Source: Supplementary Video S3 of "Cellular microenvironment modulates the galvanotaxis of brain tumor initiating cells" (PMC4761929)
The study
The authors culture patient-derived human glioblastoma cells in a microfabricated chip, apply a direct-current electric field, track single cells by time-lapse, and test which signalling molecules matter by adding inhibitors. They measure motility (path length over time) and directedness (mean cosine of the angle between cell displacement and field).

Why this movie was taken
It is part of the 2D inhibitor screen. GBM612 cells (proneural subtype) sit on a poly-L-ornithine/laminin coated surface and are treated with Y27632, an inhibitor of Rho-associated protein kinase (ROCK); the methods give 50 µM, for at least three hours beforehand. Single greyscale transmitted-light view, with no fluorescent marker. The field is 1 V/cm; the printed arrow points from the anode (+, right) to the cathode (-, left). The clock runs from 00:00 to 06:05; it is printed as "MM:HH", but 74 frames fit hours:minutes, about 5 min apart. Scale bar 100 µm.

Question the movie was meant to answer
With ROCK inhibited, how do the cells move and change shape in the field, and is there any preferred direction?

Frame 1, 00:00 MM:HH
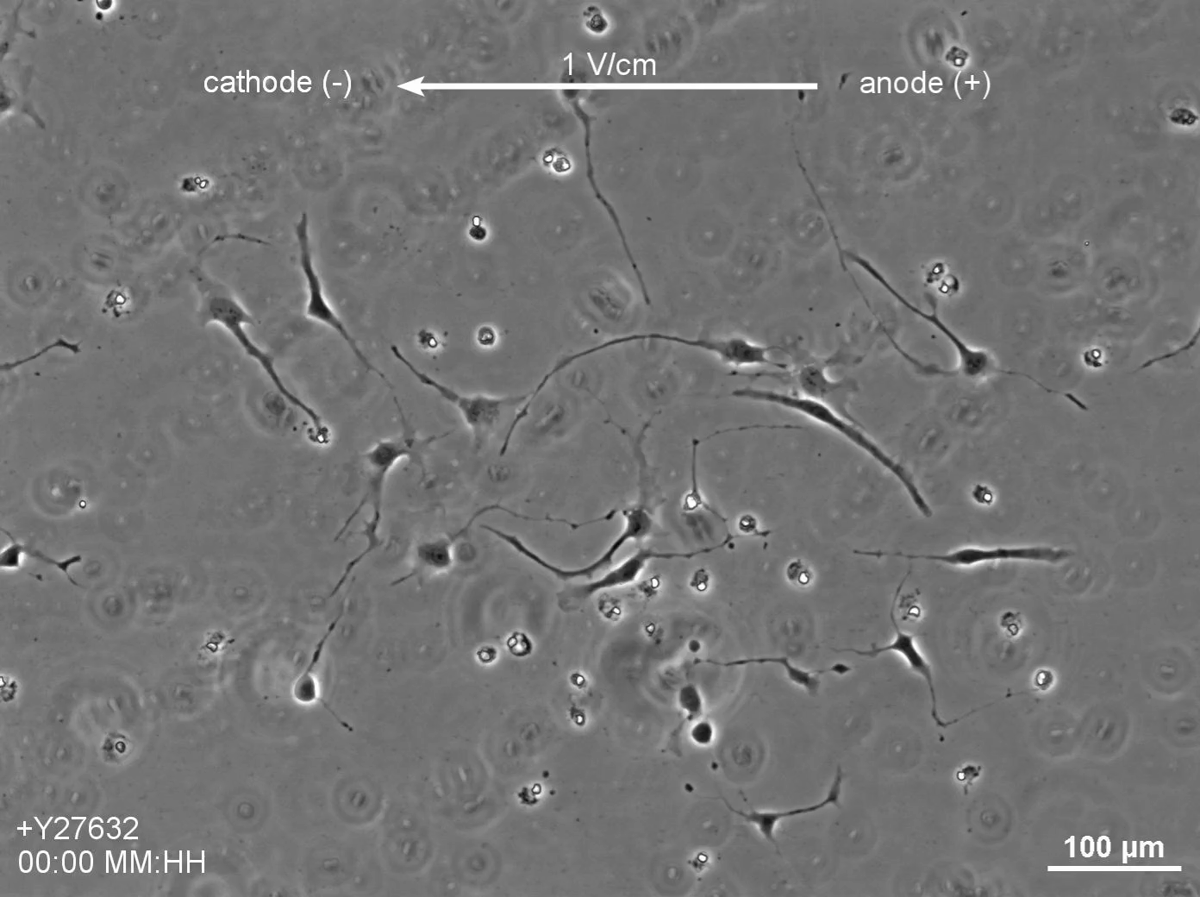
These are human glioblastoma cells of the proneural subtype, crawling on laminin, which they grip through integrins. Such a cell normally advances by actin polymerisation at its leading protrusion while myosin II contracts the body and pulls in the rear. ROCK drives that contraction by keeping the myosin light chain phosphorylated, and it also stabilises actin filaments through LIM kinase and cofilin. A direct-current field can bias where a cell protrudes, probably by redistributing charged membrane proteins or altering ion fluxes. The experiment asks whether cells with weakened contractility can still move, and whether they still choose a pole.

The cells could be weakly contractile, as hours of Y27632 should make them; other glioma lines turn stellate in this drug (PMC6562761). The shape alone does not prove it, because untreated GBM612 cells in the paper's companion movie are also elongated and many-armed, though their bodies look broader. Here, small bodies carry thin, often beaded or branched processes; one arcs about 200 µm from its soma, as if extension has outrun retraction. Several cells also keep broad, thin lamellae, so protrusion is probably still possible. A few are stout spindles with little branching, so the population is mixed. Long axes and processes point in many directions, with no obvious shared polarity toward either electrode. The small, bright, rounded bodies are probably dead cells or debris. Motility and directedness cannot be judged from one frame.

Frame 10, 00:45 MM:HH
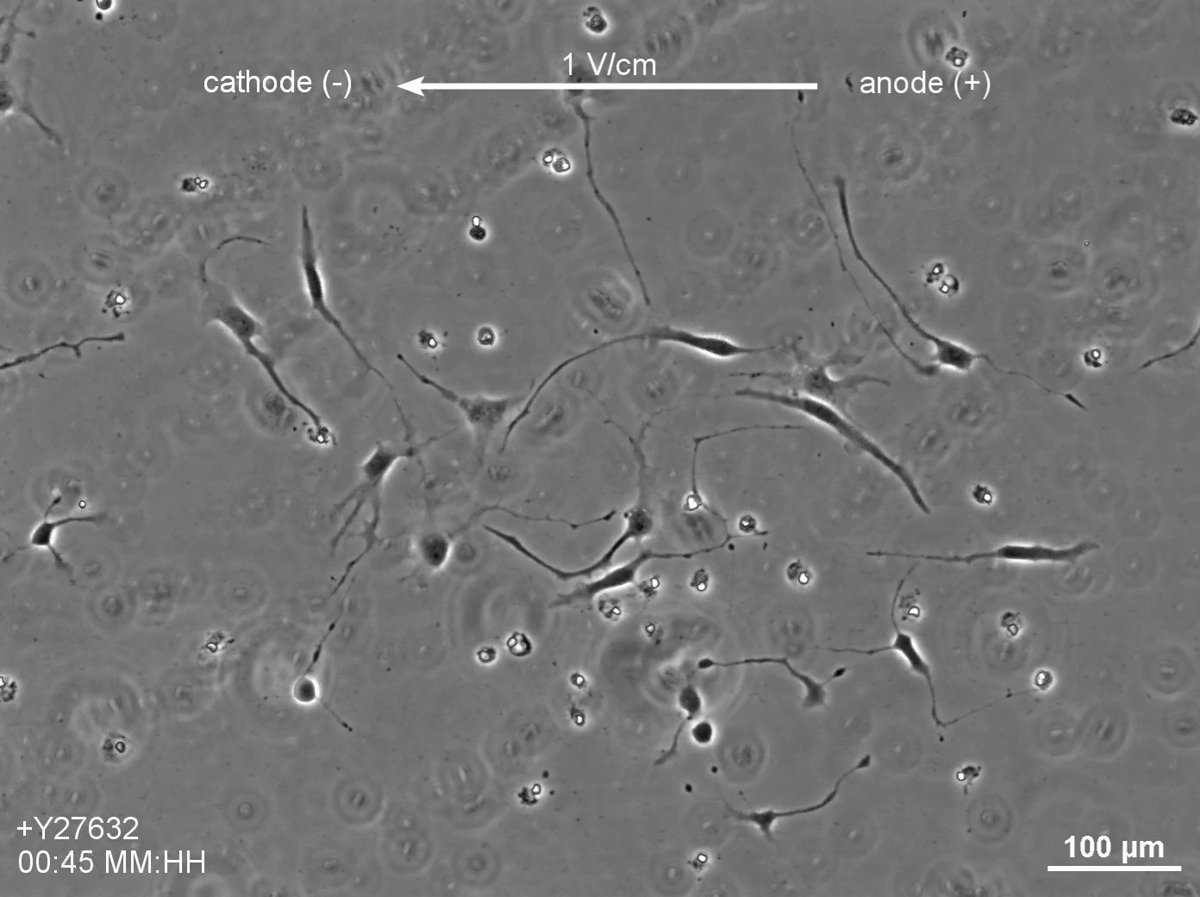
ROCK inhibition has not stopped these cells: they are extending processes and moving their bodies along them, while rears let go slowly. The horizontal spindle shows this best. Its soma shifts about 35 µm toward the anode and its front gains about 20 µm, but its thin tail gives up only about 10 µm, as expected if actin-driven protrusion persists while myosin-driven rear retraction is weak. At the cathode-side edge, one cell moves 25–30 µm anodally and a neighbouring process grows about as far.

The long-tailed cell does the opposite. Its soma bulges briefly, then narrows and slides cathodally into its existing process, so body translocation is still possible, perhaps through residual myosin activity or ROCK-independent kinases such as MRCK or MLCK. The cell near the anode label extends a process about 50 µm across the field while its soma drifts cathodally. Several of the clearest advances are anodal, but with these exceptions and only 45 minutes, a directional preference remains tentative.

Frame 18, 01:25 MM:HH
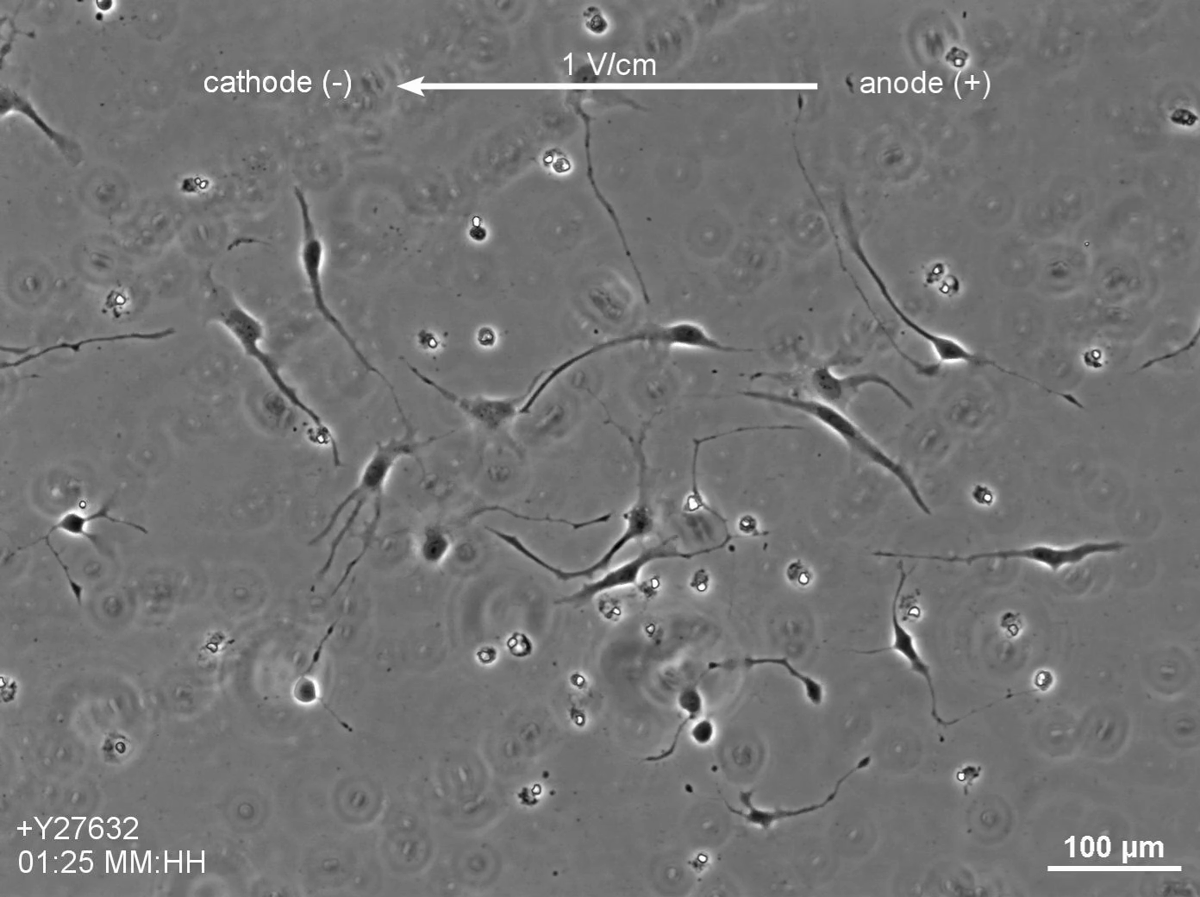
The anodal bias is strengthening, still driven by moving front and body more than by pulling in the rear. The horizontal spindle's front gains another 20 µm or so toward the anode and its soma slides about 25 µm into that process, while the tail yields only about 5 µm. At the cathode-side edge, the branched cell's soma moves about 20 µm anodally behind a renewed anode-facing process, and the process above it advances about 40 µm. The cell beside the tall spindle pushes its anodal front past the debris as its hooked rear fades to an isolated-looking piece, probably a shed remnant or one held by a tether too thin to see.

Retraction has not failed altogether. The long-tailed cell bulges, then elongates again while drawing in its long cathodal process by about 30 µm, its soma still drifting cathodally. A lower cell loses a short branch within about ten minutes, probably through residual myosin activity, weakened adhesion or actin disassembly. The tall spindle moves mostly across the field, so the bias is not universal.

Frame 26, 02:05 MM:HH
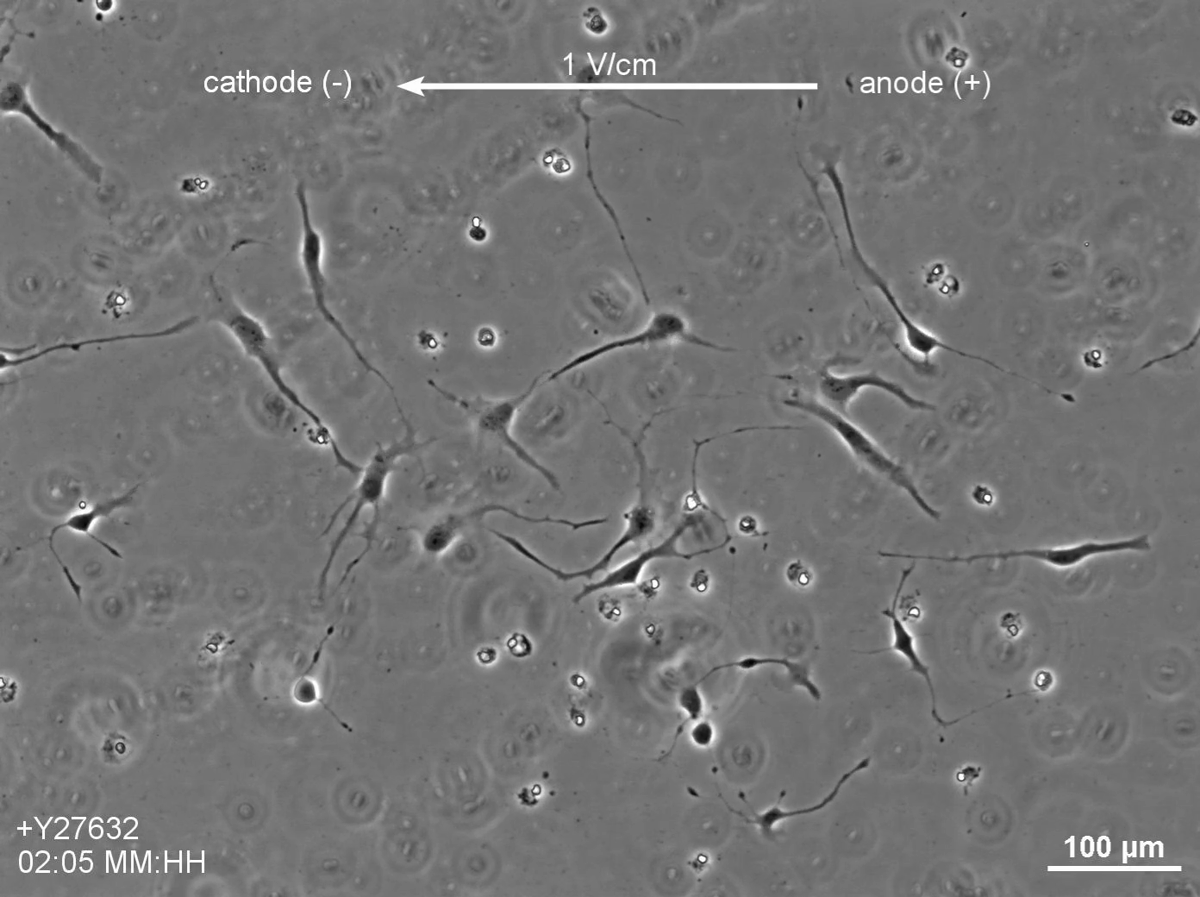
The cells keep creeping toward the anode, but rear retraction is now more evident, so I would soften my earlier emphasis on protrusion outrunning it. The diagonal spindle near mid-field draws its cathodal end in by about 30 µm, fairly steadily, while its front gains only 5–10 µm, shortening the cell. Some contractility or adhesion turnover therefore remains, perhaps through MRCK or MLCK. By contrast, the horizontal spindle repeats its pattern: its front gains nearly 20 µm and its tail yields about 5 µm.

Protrusion can also be fast. The cell at the long-tailed cell's cathodal end grows a new process roughly 60–70 µm long, mostly late in the interval, diagonally across the field and anodally. This fits Rac- or Cdc42-driven actin assembly, which does not require ROCK. A rounded cell below it flattens and begins shifting into its anode-facing process.

The exceptions persist: the long-tailed cell's soma rounds and drifts cathodally as its tail shortens, and the soma near the anode label slides about 20 µm cathodally.

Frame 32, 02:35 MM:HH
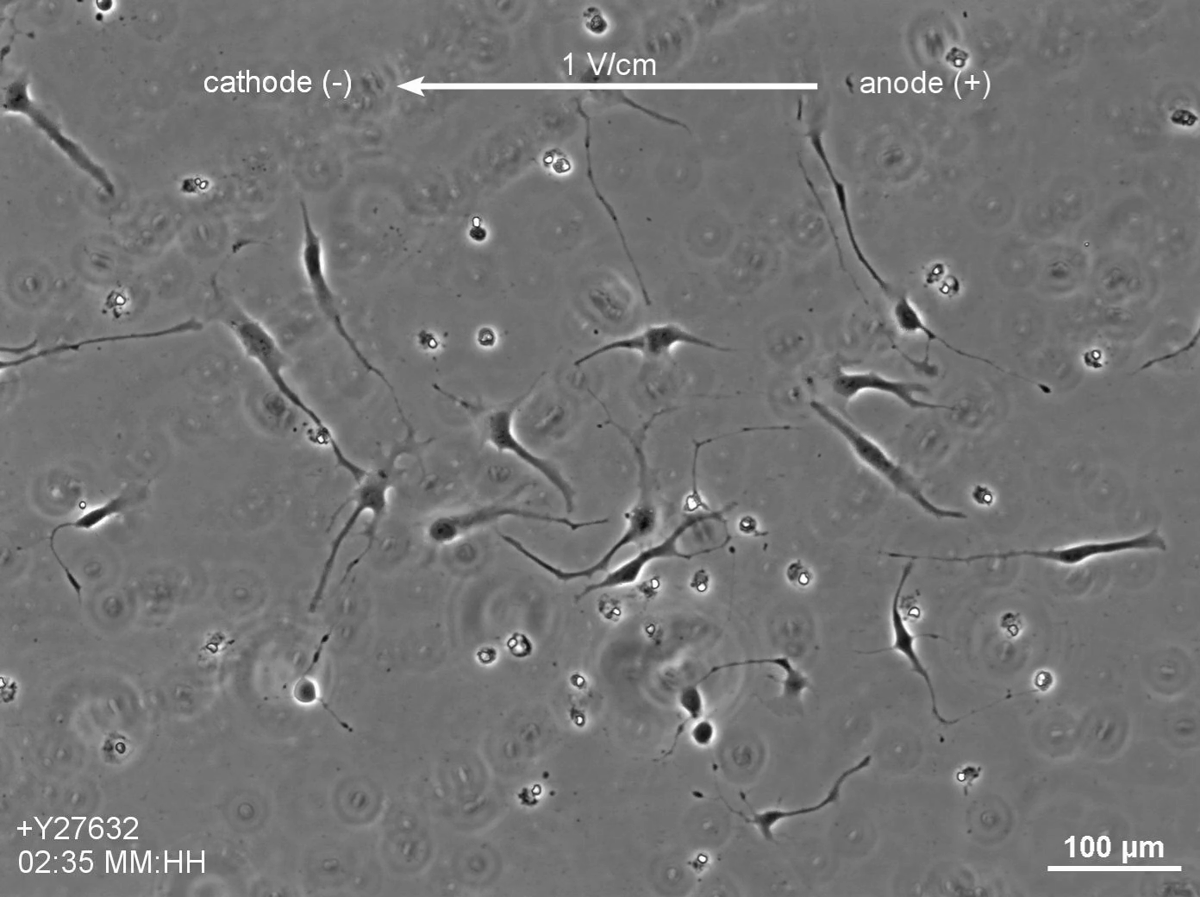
The cells are still advancing anodally, and the diagonal spindle now matches its front and rear, so a full migration step is possible with ROCK inhibited. Its front gains about 20 µm, its soma moves nearly as far, its rear yields a similar distance, and its tip turns along the field. Residual, ROCK-independent myosin activity or adhesion turnover could free the rear. The horizontal spindle's front gains another 10–15 µm over a nearly fixed tail. The cathode-side branched cell loses a side branch as its anodal end spreads.

The small cell just anodal of the two rounded bodies shows a different kind of transport. A swelling on its process slides about 25 µm toward the anodal end, fastest in the last 15 minutes, and merges with a cell body that was already there. It is therefore probably a packet of cytoplasm and membrane rather than the nucleus, though without a nuclear marker I cannot exclude the latter. The receiving end does not advance; it spreads a thin lamella across the field.

The cell near the anode label remains an exception, moving across the field and cathodally while reeling in its anodal process. The long-tailed cell shortens its cathodal process by about 20 µm, yet its soma edges cathodally.

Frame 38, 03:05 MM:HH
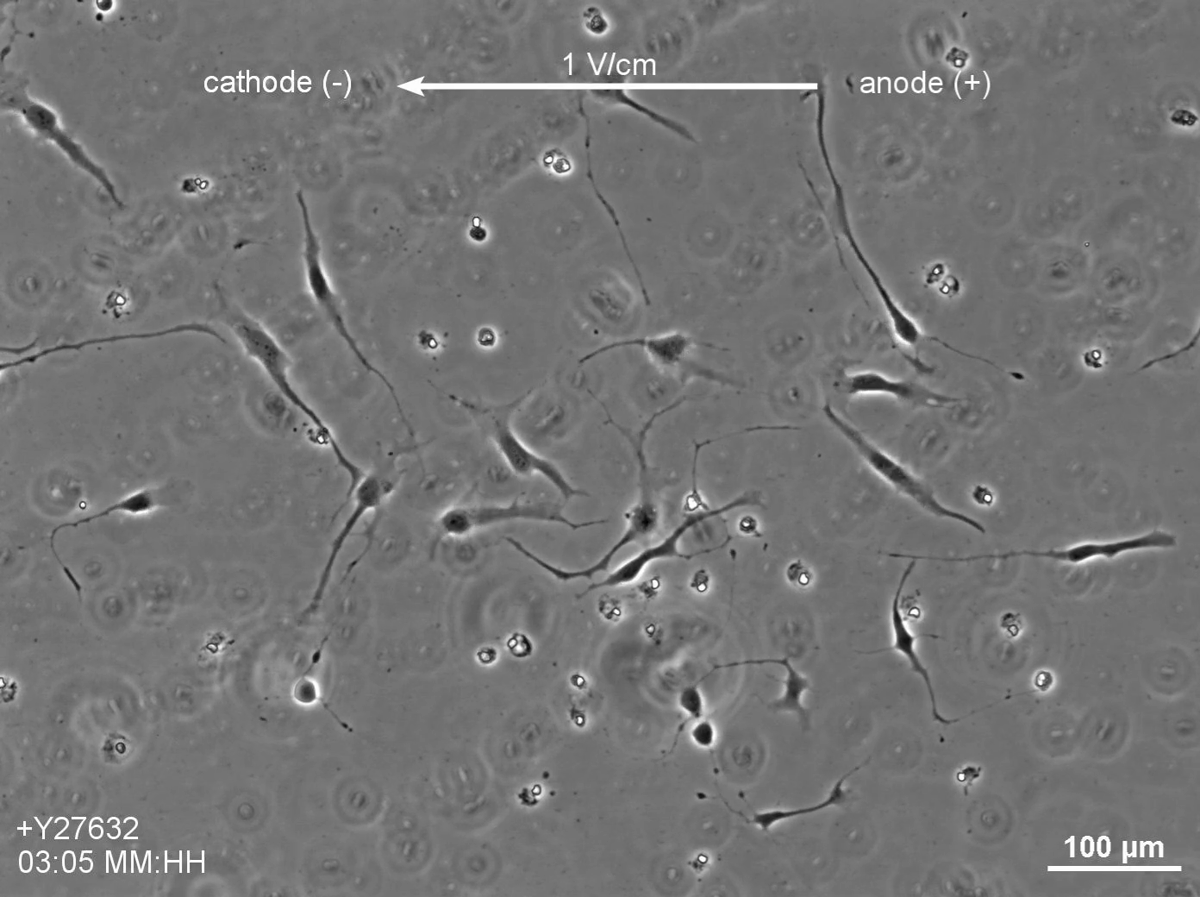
The cells continue toward the anode, and the long-tailed cell, now shortened and lying near mid-field, changes which protrusion leads after its long cathodal drift. From its anodal flank it sends a broad, thin lamella roughly 50 µm anodally and across the field, mostly in the last 15 minutes, while its older anodal process thins. Rac- and Arp2/3-driven actin assembly could build this new front while the old one loses actin or membrane. Its soma has only begun to shift, so the front changes first. This suggests the field biases which protrusions win, rather than steering one fixed front. I will call it the mid-field cell from here on.

Body movement again runs ahead of rear release. The branched cell at the cathode-side edge moves its soma about 30 µm anodally, while its tail tip stays anchored and the process is drawn thin. The process above it extends another 20 µm. The diagonal spindle gains nearly 20 µm in front and yields about 10 µm behind.

The cell near the anode label lengthens its far, cross-field process by about 25 µm and reels in about 20 µm of its beaded anodal process, but its soma slips cathodally for about ten minutes and then slides back. Tip growth and soma movement are therefore uncoupled in this cell.

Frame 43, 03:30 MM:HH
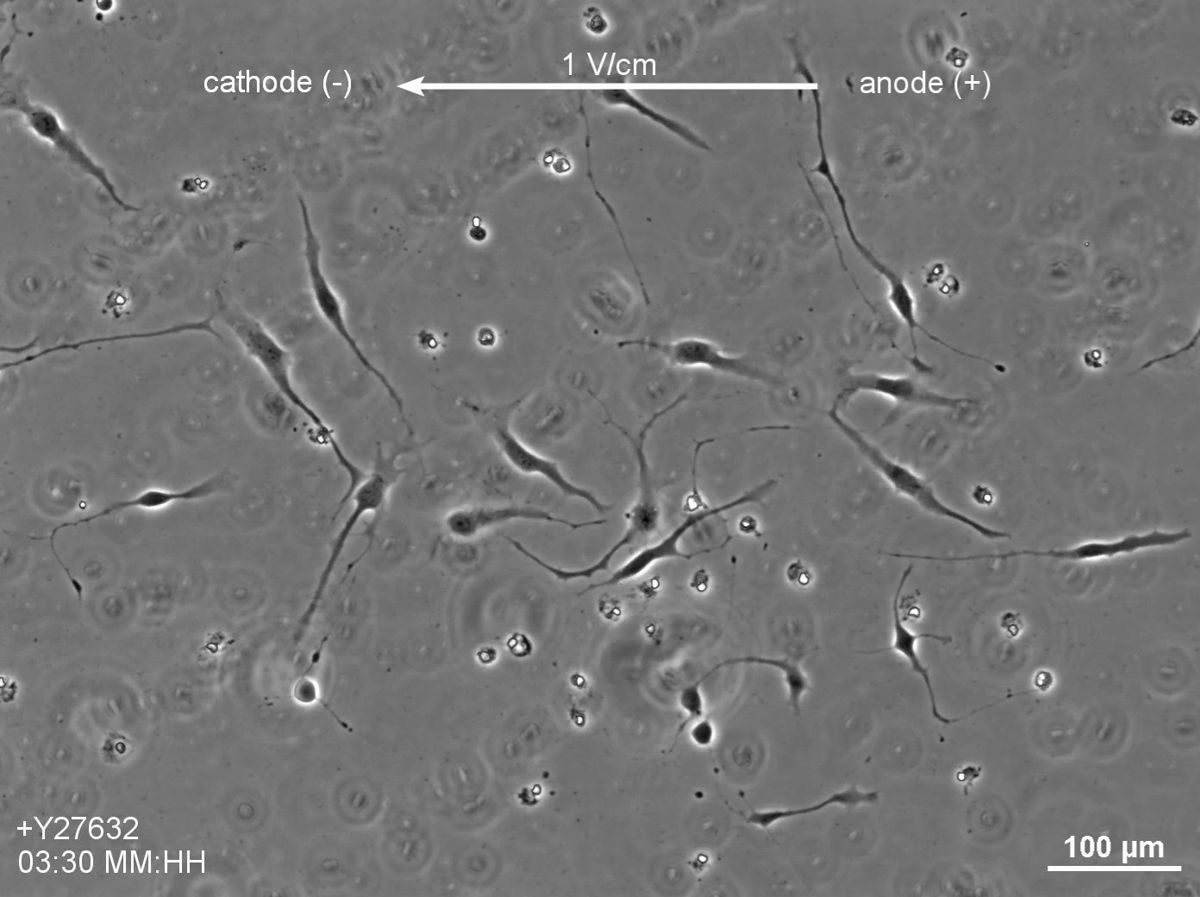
The mid-field cell now travels behind the lamella it built, which supports the idea that competing protrusions settle its direction. Its older anodal process is resorbed, its soma moves about 20 µm anodally, and front and rear each shift roughly 30 µm, so this cell still releases its rear well with ROCK inhibited. Branched actin assembly probably sustains the winning front, while residual myosin or adhesion turnover frees the tail.

The branched cell at the cathode-side edge separates these steps: it grows an anodal process of about 50 µm and its soma advances only about 10 µm, with the tail tip still anchored. The cell below the horizontal spindle's tail thickens a faint anode-facing side branch that it has held since about 02:15, lengthening it slightly to about 30 µm and broadening its tip. The bias can perhaps act on a cell's flank too, but this soma stays put.

The cell near the anode label still dissents: its soma slides about 20–25 µm across the field, mostly late, and a swelling moves outward along its leading process, probably cytoplasm travelling ahead of the soma.

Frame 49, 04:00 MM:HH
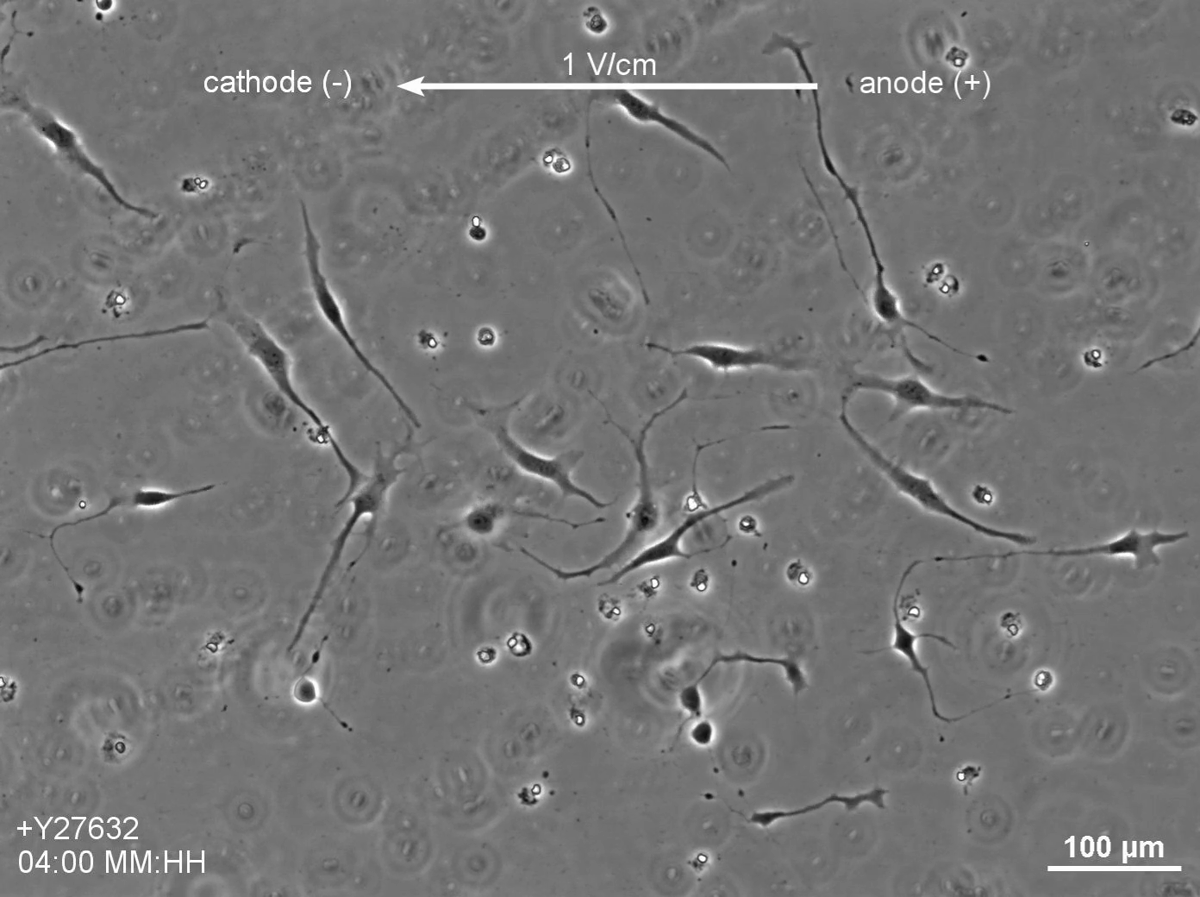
The horizontal spindle finally completes a migration step, so ROCK inhibition has delayed its rear release rather than abolished it. Its anodal end holds position but spreads into short branches; the soma slides about 25 µm toward it, then the long-anchored tail yields about 40 µm, mostly late. Tension from the moving body could break the old adhesions, helped by residual myosin or integrin turnover; a neighbour's process, growing up to meet the tail, makes its exact end uncertain.

The mid-field cell keeps its steps coupled: front, soma and rear all advance about 20 µm, and its front realigns with the field. The branched cell at the cathode-side edge stalls instead. Its anodal process extends slightly, then withdraws about 20 µm, with soma and tail nearly still, so a field-facing protrusion need not persist.

The cell near the anode label still dissents: its soma compacts and drifts about 10 µm cathodally, its anodal process shortens, and its far tip spreads.

